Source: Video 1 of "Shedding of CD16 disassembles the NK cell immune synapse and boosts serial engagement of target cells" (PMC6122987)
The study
The authors study how human natural killer (NK) cells respond to, and interact with, surfaces and target cells that engage different activating receptors, mainly the Fc receptor CD16 (engaged by the Fc part of the antibody rituximab) and NKG2D (engaged by the ligand MICA).

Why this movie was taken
It is part of the description of the contact that NK cells make with activating surfaces. IL-2-cultured primary human NK cells, with no inhibitor mentioned, are filmed live as they land on a glass coverslip coated with rituximab plus the adhesion ligand ICAM-1. A companion movie shows a MICA-coated surface. Imaging is internal reflection microscopy (IRM) on a confocal microscope at 37°C. It is label-free, so there is no fluorescent marker; grey levels reflect how close the cell is to the glass, and close contact generally looks darker than the background. Single panel, one frame per second, 360 frames; the printed clock (min:s) runs from 00:00 to 05:59. A scale bar is drawn; its length is not given for the movie (20 µm in the related figure).

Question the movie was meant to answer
How do the size, shape and position of the NK cell contact with a rituximab-coated surface change over time after landing?

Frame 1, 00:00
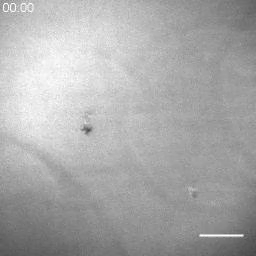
The system is a human NK cell meeting a surface that imitates an antibody-coated target. Rituximab's Fc portions can engage CD16, which signals through ITAM-bearing adaptor chains and Syk-family kinases, while ICAM-1 binds the integrin LFA-1. In other work, these signals together drive actin polymerisation at the cell edge, so that a round cell flattens and spreads into an immune synapse, the platform for releasing lytic granules. IL-2 culture leaves the cells primed for this response. The movie asks how far the contact spreads, what shape it takes, and whether it stays put or travels. Because IRM reports only membrane lying very near the glass, a cell still hovering above is almost invisible.

At present no NK cell has a spread contact, and most of the coated surface is unoccupied. One small, dark, jagged patch lies close to the glass, far smaller than a cell's footprint. It may be the first touch of a settling cell, made by a few microvilli or short protrusions, before receptor signalling has widened the contact. A second, fainter spot could be another tentative touch. A single frame cannot exclude adherent debris for either; growth from these sites would support landing.

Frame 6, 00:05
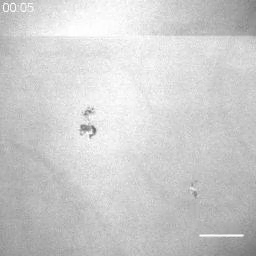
The NK cell is probably landing and beginning to spread. Within a few seconds its jagged patch widens from about a quarter to over a third of the scale bar, as expected if first touches recruit neighbouring membrane and unlike inert debris. The growth begins by 00:02, before the abrupt focus or illumination shift at 00:05 that sharpens the detail, so it is not only an optical change. LFA-1 and CD16 binding, with early actin-driven protrusion, could pull the membrane down, although passive settling may contribute this early.

The contact also becomes uneven: by 00:04–00:05 a curved, close rim partly surrounds a brighter gap, suggesting that the membrane there is farther from the glass. Just beside it, a smaller cluster of touches strengthens; it could belong to the same cell or to a second one. The distant spot stays tiny and uncertain. Neither main patch has travelled; the contact is enlarging in place.

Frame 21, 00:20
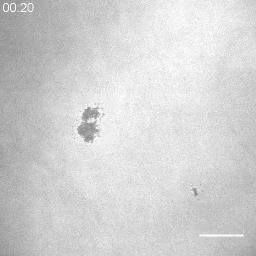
The NK cell is consolidating its first touches into a continuous contact and pushing the edge outward. In the main patch, separate close points multiply and join, filling the raised gap between about 00:08 and 00:15. The patch then reads as one nearly even sheet about half a scale bar across, with a ragged, finely dotted margin. This suggests that small protrusions touch down ahead of the edge and the membrane between them is then drawn down, probably by LFA-1 and CD16 binding plus branched actin growth. Steady widening on several sides makes passive settling alone less likely.

The neighbouring cluster follows the same course with a lag, growing from scattered points into a patch that is still open on one side. By 00:18–00:20 the two nearly meet, with a raised cleft between them. They could be two footholds of one cell or two adjacent cells; a smooth merger would favour one.

Both patches enlarge in place, without net travel. The distant spot stays tiny, so it shows no spreading response.

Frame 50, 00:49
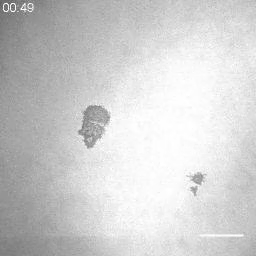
The NK cell is joining its two footholds into one synapse-like contact, which favours a single cell over two neighbours. A bridge forms along one side by 00:25, leaving a raised notch that narrows, mostly after 00:39, to a thin seam by 00:49. The seam is probably a membrane fold not yet drawn down, though a border between two closely abutting cells isn't excluded.

The contact is now about one scale bar long and becoming asymmetric. Its later-formed half widens into an even sheet with a smooth, rounded edge, as expected if branched actin now drives a continuous lamellipodium. The first-formed half turns mottled from about 00:30 and tapers, suggesting membrane lifting in places. This could be early front–rear polarity, but the contact has not left its landing site.

The distant spot now looks like another landing cell, correcting my earlier reading of no response: new touches appear beside it by 00:25–00:30, coalesce, and outgrow it, with thin, filopodium-like spikes by 00:49.

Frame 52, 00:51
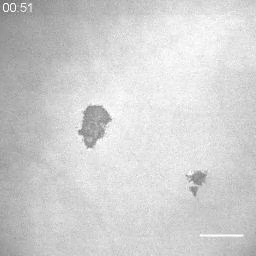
The main NK cell is closing the seam between its two footholds, which leans toward a single cell. The raised seam has been thinning since about 00:39 and is still traceable at 00:50; by 00:51 its inner two-thirds are hardly raised, while a short stretch near the outer edge remains. This suits a thin membrane fold being drawn down as receptors and LFA-1 engage on both flanks. The last step coincides with the movie's largest brightness shift, so I would not read it as a fold zipping shut within a second, and two tightly abutting cells could also lose a visible border. For the same reason, the less mottled look of the first-formed half is uncertain. The later-formed half pushes a small pointed protrusion from its shoulder, while the rest of the outline holds and the contact stays at its landing site.

The second landing cell keeps spreading: its larger patch fills out around the bases of its spikes, as if membrane were advancing between filopodium-like anchors. Its smaller patch becomes a more solid wedge, and a raised gap still separates the two.

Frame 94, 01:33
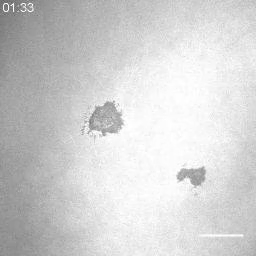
The main NK cell has broken symmetry and begun to travel, so its contact is no longer fixed at the landing site. The notch between its two footholds fills by 01:05, and the footprint peaks at about 0.6 of a square scale bar near 01:05-01:12. Then the tapered, first-formed half narrows and peels away, while the later-formed side advances, in all by roughly 0.3 scale bar over the interval. Loss at the rear outruns gain at the front: the footprint becomes compact and shrinks by about a fifth by 01:33, so spreading gives way to partial contraction as crawling starts. Dots and short strands persist where the rear withdrew, probably retraction fibres held by LFA-1 or CD16. Branched actin at the front and myosin-driven rear detachment would explain this. Stage drift would not, because the second cell's far edge hardly moves. Brighter interior patches near the rear, from about 01:13 and clearest around 01:26, suggest locally raised membrane.

The second cell redistributes its contact: its wedge joins the larger patch by 01:05, then withdraws leaving dots, while a new lobe fills in where spikes had touched down, supporting their role as anchors.

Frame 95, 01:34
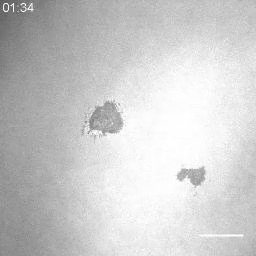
Neither NK cell changes its contact measurably in this second, so the asymmetric, travelling state of the main cell persists rather than being reset. Its compact footprint keeps the same area and position, with raised membrane still near the rear. The dots and strands left behind also stay in place, which fits retraction fibres still held to the surface by LFA-1 or CD16, though one second is too short to tell how long they last. The front's advance, averaged from the earlier interval, would be too small to resolve here.

The second cell keeps its two-lobed contact and the trail of dots beside it. The raised notch between its lobes looks slightly narrower and sharper, and the main cell's leading margin slightly smoother, but the background brightness shifts in the same frame, so I would not read either as new adhesion or membrane lifting.

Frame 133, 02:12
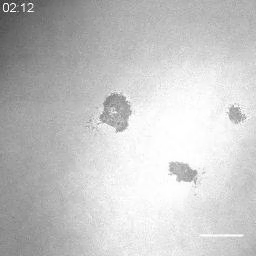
Both landed NK cells are now crawling, in different directions, which rules out stage drift or fluid flow as a shared cause. The main cell moves about 0.3 scale bar farther from its landing site. It broadens across its direction of travel behind a convex front, while its rear becomes concave and tapers to a corner near the remaining dots and strands. This fits branched actin pushing the front while myosin contraction strains rear LFA-1 and CD16 bonds. An interior gap opens by 01:47 and then fluctuates, probably membrane lifted from the glass; IRM cannot show whether granules gather there.

The second cell fills its notch and extends the lobe facing away from its dots. At 01:47 a curved rim touches down around less closely attached membrane, which fills in by 02:12 as the opposite end withdraws, leaving more dots.

A third cell makes a small touch by 01:55, bristles with short contacts by 02:06, and forms a compact patch by 02:12. It repeats the early spreading sequence without the long delay of the second cell, though no faster than the main cell did.

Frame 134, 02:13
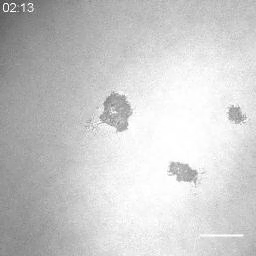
None of the three NK cells measurably moves or spreads in this second, so the two older cells keep their polarised footprints and the third its compact early patch. The raised gap inside the main cell also persists.

The useful evidence is at the rear. Some of the main cell's dots now read as thin, branching strands, one running back to its tapered rear corner, and the second cell shows short strands on its withdrawing side. This strengthens the retraction-fibre reading: membrane tethers probably still join the cell to old LFA-1 or CD16 attachment points, rather than the dots being only detached fragments. Background brightness shifts in the same frame and fine detail sharpens, so the strands were probably already there and became easier to see, rather than forming or settling onto the glass within a second. Whether they hold the rear back or simply trail behind it cannot be judged yet.

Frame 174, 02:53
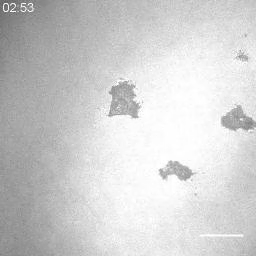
The main NK cell keeps crawling on a gently curving course, so its polarity persists while it reshapes its rear. Its contact shifts by about a third of a scale bar, turned only about 20 degrees from its earlier path. The tail protruding from its rear is withdrawn quickly between 02:26 and 02:33. By 02:40 the rear is a smooth, shallow arc between two corners, probably actomyosin tension pulling between the last LFA-1 or CD16 anchors. The front stays ragged, with small touches ahead of it by 02:53. Most of the old strands vanish by 02:33, so these tethers are short-lived and did not stop the rear.

The second cell creeps away from its thinning trail and bends into an arch as membrane along one flank lifts, clearly after 02:46.

The third cell spreads to nearly twice its width, becoming angular and reaching the field's edge, with a raised gap by 02:53. Beyond it, new touches from about 02:29 become a small spiky patch, probably a fourth cell landing.

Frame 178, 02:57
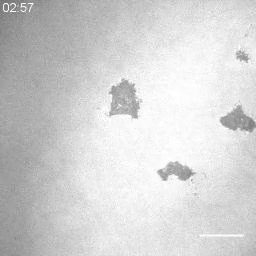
The main NK cell is extending its front while its rear holds, so protrusion and retraction are not locked together second by second. By 02:55 the small touches just ahead of its ragged front have become part of a pointed margin, and the notch in one flank largely fills by 02:56. This fits branched actin advancing the membrane between new LFA-1 or CD16 footholds. The concave rear barely moves between its two corners, as if those anchors still resist actomyosin tension.

The third cell's raised gap shrinks to a trace by 02:57, so its membrane had probably lifted only briefly. The probable fourth cell's touches thicken into a more solid, still spiky patch, which supports landing.

The second cell keeps its arched contact and spike-like tether. Its raised limb looks more closely attached and its trail dots clearer at 02:57, but contrast shifts in that frame, so neither is secure evidence of new adhesion.

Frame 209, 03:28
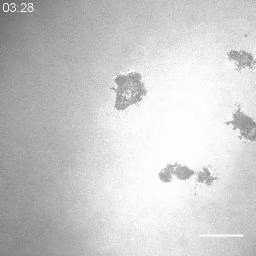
The main NK cell has freed one of its two rear anchors and reshaped its rear without changing course. Its concave rear persists until about 03:12, but by 03:18 one corner has released, leaving an oblique trailing edge that runs to the other corner while the adjacent flank bulges into a rounded, finely spiked margin. The contact as a whole keeps the heading it already had, so this looks like loss of an anchor during steady crawling. Actomyosin tension probably broke that corner's LFA-1 or CD16 bonds, so the anchors delayed retraction rather than preventing it. A raised central gap is clear by 03:28.

The third cell withdraws a broad lobe through a stalk (03:12–03:18) to a thin spike, while the rest shifts away. The fourth doubles its width, confirming landing.

Beside the second cell's trailing tip, touches visible by 03:04 grow into a spiky patch by 03:28. This repeats the landing sequence and is probably a fifth cell, although a new foothold of the second cell remains possible. The second cell's arch stays nearly in place, with its connecting band thinning as membrane there probably lifts.

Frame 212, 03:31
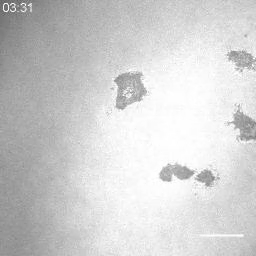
The probable fifth NK cell is turning its scattered touches into a continuous foothold: its spiky patch becomes a compact, nearly solid diamond by 03:31, with separate dots still around its margin. The gaps fill with little gain in overall reach, so membrane is probably being drawn down between existing contacts by LFA-1 and CD16 binding and local actin growth. A raised cleft still separates it from the second cell, leaving their relationship unresolved.

The second cell's connecting band fills out again and its notch narrows, so the thinning I noted at 03:28 was temporary; its membrane probably hovers near the glass and readily reattaches.

The main cell keeps its position and central gap, while its trailing flank pulls slightly inward and a spike there shrinks to an isolated dot. This suggests a short tether lost close contact, leaving its tip attached. The background brightness shifts, but that alone would not change these shapes.

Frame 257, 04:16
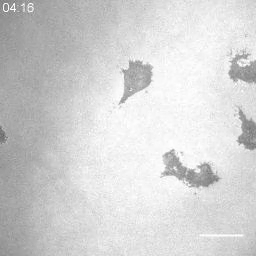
The main NK cell keeps crawling while its last rear anchor holds, so its body stretches away from that point. Its front advances by roughly a third of a scale bar, but the remaining corner barely moves and draws out into a narrow tail from 03:46. Branched actin probably pulls the body forward against lingering LFA-1 or CD16 bonds. The raised central gap persists until at least 04:08, then nearly closes by 04:16. The third cell also tapers to a tail as its body shifts away.

The fourth cell's patch opens into a ring by about 03:54–04:01, then a crescent around a raised centre, probably because its edge adheres while central membrane lifts.

The second cell fills its notch and extends a new lobe sideways. The cleft to the "fifth cell" closes by about 04:01 and the contacts stay joined, weakening my separate-cell reading; a second foothold of one cell now seems at least as likely, though abutting cells remain possible.

Another close contact appears at the field's edge by 04:01 and enlarges, either landing or crawling into view.

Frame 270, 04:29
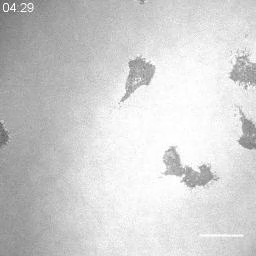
The two halves of the joined contact (second and "fifth" cells) are separating again, which shifts the balance back toward two abutting NK cells. Small gaps in one half fill by 04:22, but by 04:25 a raised cleft cuts across the junction, and only a narrow bridge remains by 04:29. Because the membranes on either side stay attached, this looks like a border reopening, although one cell lifting a thin neck would look similar.

The main cell edges forward by less than a tenth of a scale bar while its tail tip nearly stays put and its neck narrows. Its last LFA-1 or CD16 anchor probably still resists the pull. Raised patches reopen inside it near the rear by 04:27, before the contrast shift at 04:28–04:29, so the near-closure at 04:16 was temporary.

The fourth cell's crescent fills with speckled touches, so its lifted centre is reattaching piecemeal. The third keeps its thin tail. The contact at the field's edge enlarges slightly, and another small one appears at a different edge, either landing or crawling in.

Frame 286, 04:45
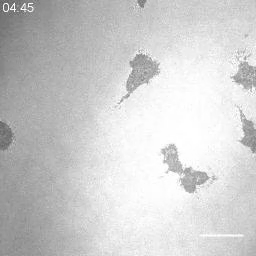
The main NK cell is still being stretched between an advancing front and a rear anchor that has not let go. Its front gains about a tenth of a scale bar, while the tail tip stays put and the neck behind the body thins to a narrow strand. Branched actin is probably pulling the body forward against the last LFA-1 or CD16 bonds. The raised patches inside it close again, so this lifting is reversible.

The fourth cell, having refilled its lifted centre, now pulls in one side, leaving branching strands there like the main cell's earlier retraction fibres, and appears to be starting to polarise.

The joined contact stays linked by only a narrow neck while its halves remodel differently. One narrows, with membrane lifting behind its tip from about 04:34 and partly reattaching by 04:45; the other loses a spiky lobe and extends a new one sideways. This independence modestly favours two cells.

The contact at one field edge widens behind a smooth convex margin; landing or crawling in remains unresolved.

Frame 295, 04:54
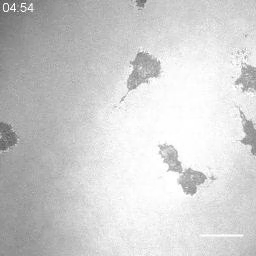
The NK cells keep remodelling their contacts piecemeal, with rear tethers thinning while fronts advance. The main cell's front gains only a little, but its tail thins to a thread and its far end breaks into dots by 04:54. The last LFA-1 or CD16 anchors may be giving way, though the thread still joins the body and reaches back toward them. A raised patch reopens inside the body from about 04:51.

The fourth cell pulls further from its branching strands, which become separate dots, supporting the reading that it is polarising.

In the joined contact, the seam between two lobes of one half fills by about 04:51, so it was probably a fold within one cell, although abutting membranes can also close a gap; the lobe facing the spiky remnant then draws back from it. In the other half, a closely attached rim surrounds lifted membrane while small spikes touch down beyond its tip. The narrow neck persists, leaving one cell or two unresolved.

The contact at one field edge advances about a tenth of a scale bar. Its smooth margin turns ragged and a raised gap opens behind it, as in the earlier spreading cells.

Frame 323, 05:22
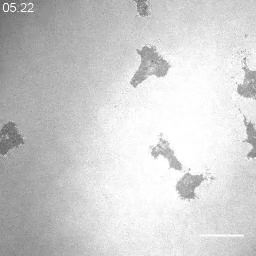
The main NK cell parts from its tail and now crawls as a broad fan with a blunt rear. At 04:55 the thread loses close contact where it joins the body, leaving an isolated rod on the surface; the rod breaks into a row of dots by about 05:13, and only faint traces remain by 05:22. The weak point was therefore the thread near the body rather than its LFA-1 or CD16 anchors, which held longer. The thread may have torn under actomyosin pull or only lifted from the glass, where IRM cannot follow it. Meanwhile its front gains about a fifth of a scale bar and widens into two lobes. A central gap, clearest at 05:13–05:17, partly refills.

The joined contact separates: its neck thins, and from about 05:09 only dots and fine strands lie in the gap. One half pushes branching lobes away while the other becomes crescent-shaped, further favouring two cells, although IRM would miss a lifted bridge.

The fourth cell confirms its polarisation, moving away from its fading dots with a tail toward them and a smoother, convex front. The third cell's tail tip also breaks up.

Both contacts at the field edges extend inward; this now looks more like crawling in, but continued spreading remains possible.

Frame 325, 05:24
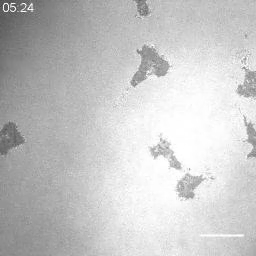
The NK cells are changing attachment within their contacts faster than they travel. In the main cell, the diffuse lifting in its centre gives way by 05:24 to a sharper raised notch between the blunt tail and the front lobes, while its outer outline barely moves. Actomyosin tension between the tail and the spreading front could be peeling membrane there, although a contrast shift sharpens the detail. Dots along its old tail path show more clearly, so some tether remnants outlast the release I described at 05:22.

The two separated contacts remain apart, with the same dots between them. The one with branching lobes notches at its waist, probably as membrane there lifts. The crescent-shaped one loses most of the short spikes at its lower corner, which rounds up, suggesting local retraction; its new mottling is less secure.

The fourth cell's tail breaks into a cluster of small touches, consistent with its rear anchors failing piecemeal as the main cell's did.

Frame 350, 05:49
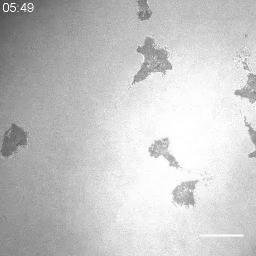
The two halves of the formerly joined contact are crawling apart as two polarised units, the strongest support so far for two NK cells. The crescent-shaped one moves about a fifth of a scale bar, with a convex, finely spiked front and a concave rear facing the dots left by its withdrawn corner. The other gathers its branching lobes into a compact body trailing a stalk. That stalk loses close contact at the waist around 05:41 and rejoins by 05:49, so an IRM gap need not mean a severed membrane.

The main cell pushes its front lobes out by nearly a fifth of a scale bar, probably by branched actin growth. Its raised notch mostly fills by 05:41, although mottling remains. Its blunt tail sharpens to a point that barely moves, suggesting a renewed LFA-1 or CD16 anchor.

One edge-of-field contact now shows its rear margin inside the field while its front advances slightly, so that cell was crawling in. The fourth cell also moves farther from its dots and extends a side lobe.

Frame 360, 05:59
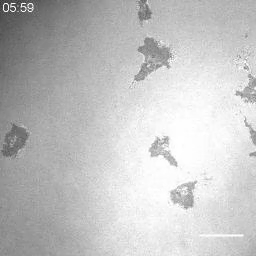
The NK cells end the movie still crawling and remodelling, with none settling into a stable, symmetric contact. The main cell fills the recess along its front, with small touches ahead of the margin, probably as branched actin advances membrane between LFA-1 or CD16 footholds. Meanwhile a gap opens at its neck from 05:51 and enlarges, and its tail pulls in slightly, leaving thin strands. The anchor I suggested at 05:49 is therefore holding only through these tethers.

The crescent-shaped cell edges forward while its raised centre widens. The cell that crawled in from the field's edge advances slightly and opens a central gap by 05:54 that persists. Such lifting seems compatible with crawling, though IRM cannot identify what lies above it.

Over six minutes, contacts on rituximab plus ICAM-1 spread from scattered touches, then became asymmetric and mobile. They resemble the migratory "kinapses" described in NK cells, where LFA-1 ligation alone gives asymmetric spreading and migration [PMC2707003]; ICAM-1 could thus contribute much of this crawling. This movie does not reveal signalling or degranulation.

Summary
NK cells on rituximab plus ICAM-1 spread first, then crawl. CD16 can bind the antibody's Fc portions and LFA-1 binds ICAM-1; in other work, their signals drive actin protrusion. The main cell begins as a small, jagged touch at 00:00. It joins two footholds by about a minute, peaks in area near 01:10, then contracts by about a fifth as it starts to travel. By 01:33 its rear leaves dots and strands, probably retraction fibres. Its concave rear holds at two corners (02:57), frees one by 03:18, then stretches into a tail (04:45). The tail parts from the body at 04:55 and breaks into dots by about 05:13. By 05:59 the cell lies roughly two scale bars from its landing site, with a lobed front and a new tail. Other cells land, spread and polarise in different directions, so drift is not the cause. One joined contact separates by about 05:09, probably two cells. Branched actin at the front and myosin pulling at the rear would explain this, but neither is imaged.

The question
The movie answers this clearly for the main cell. Its contact area grows from under 0.1 square scale bar (00:00) to about 0.6 (01:10), falls to about 0.5 by 01:33, and then stays within roughly 0.44–0.53. Shape changes from compact (01:33) to concave-backed (02:57), tailed (04:45) and lobed (05:59). Position is fixed at first, then shifts continually at about 0.4 scale bar per minute along a persistent, gently curving path. No contact settles into a stable, symmetric synapse. In the companion movie, which should be the MICA surface, several contacts instead stay rounded and in place for about ten minutes before some extend lobes; it starts after spreading, so the comparison is loose. LFA-1 ligation alone makes NK cells spread asymmetrically and migrate, whereas NKG2D gives a stop signal [PMC2707003]. The crawling here may therefore reflect ICAM-1 with a weak or lost CD16 stop signal; without an ICAM-1-only control it cannot be attributed to CD16. Several cells are cut by the field's edge, and only a few are seen.

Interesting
1. *Rear release.* Anchors hold while the tail stretches, parts near the body and is left on the surface as dots. ADAM17 cleaves CD16 after activation [PMC4376770], and blocking this shedding reduces NK cell detachment from antibody-coated targets [PMC8008054]; alternatively LFA-1 bonds or the membrane thread could fail. The release is clear; its mechanism is a guess. Test with ADAM17 or myosin inhibitors, LFA-1 blockade, and staining of the dots for CD16, LFA-1 and membrane.

2. *Reversible raised gaps.* Several crawling cells lift interior membrane, which often reattaches. This could reflect contraction, weak adhesion or a cleared secretory zone. I am confident that gaps recur, but not about their function. Test with IRM plus labelled actin, granules and a degranulation reporter.

3. *Joining and separating contacts.* The contact joined around 04:01, showed a cleft again by 04:25 and separated by about 05:09. Two cells could abut and then repel or simply crawl apart. Two cells are likely, not proven; repulsion is speculative. Test with differently dyed cells and collision tracking at several densities.

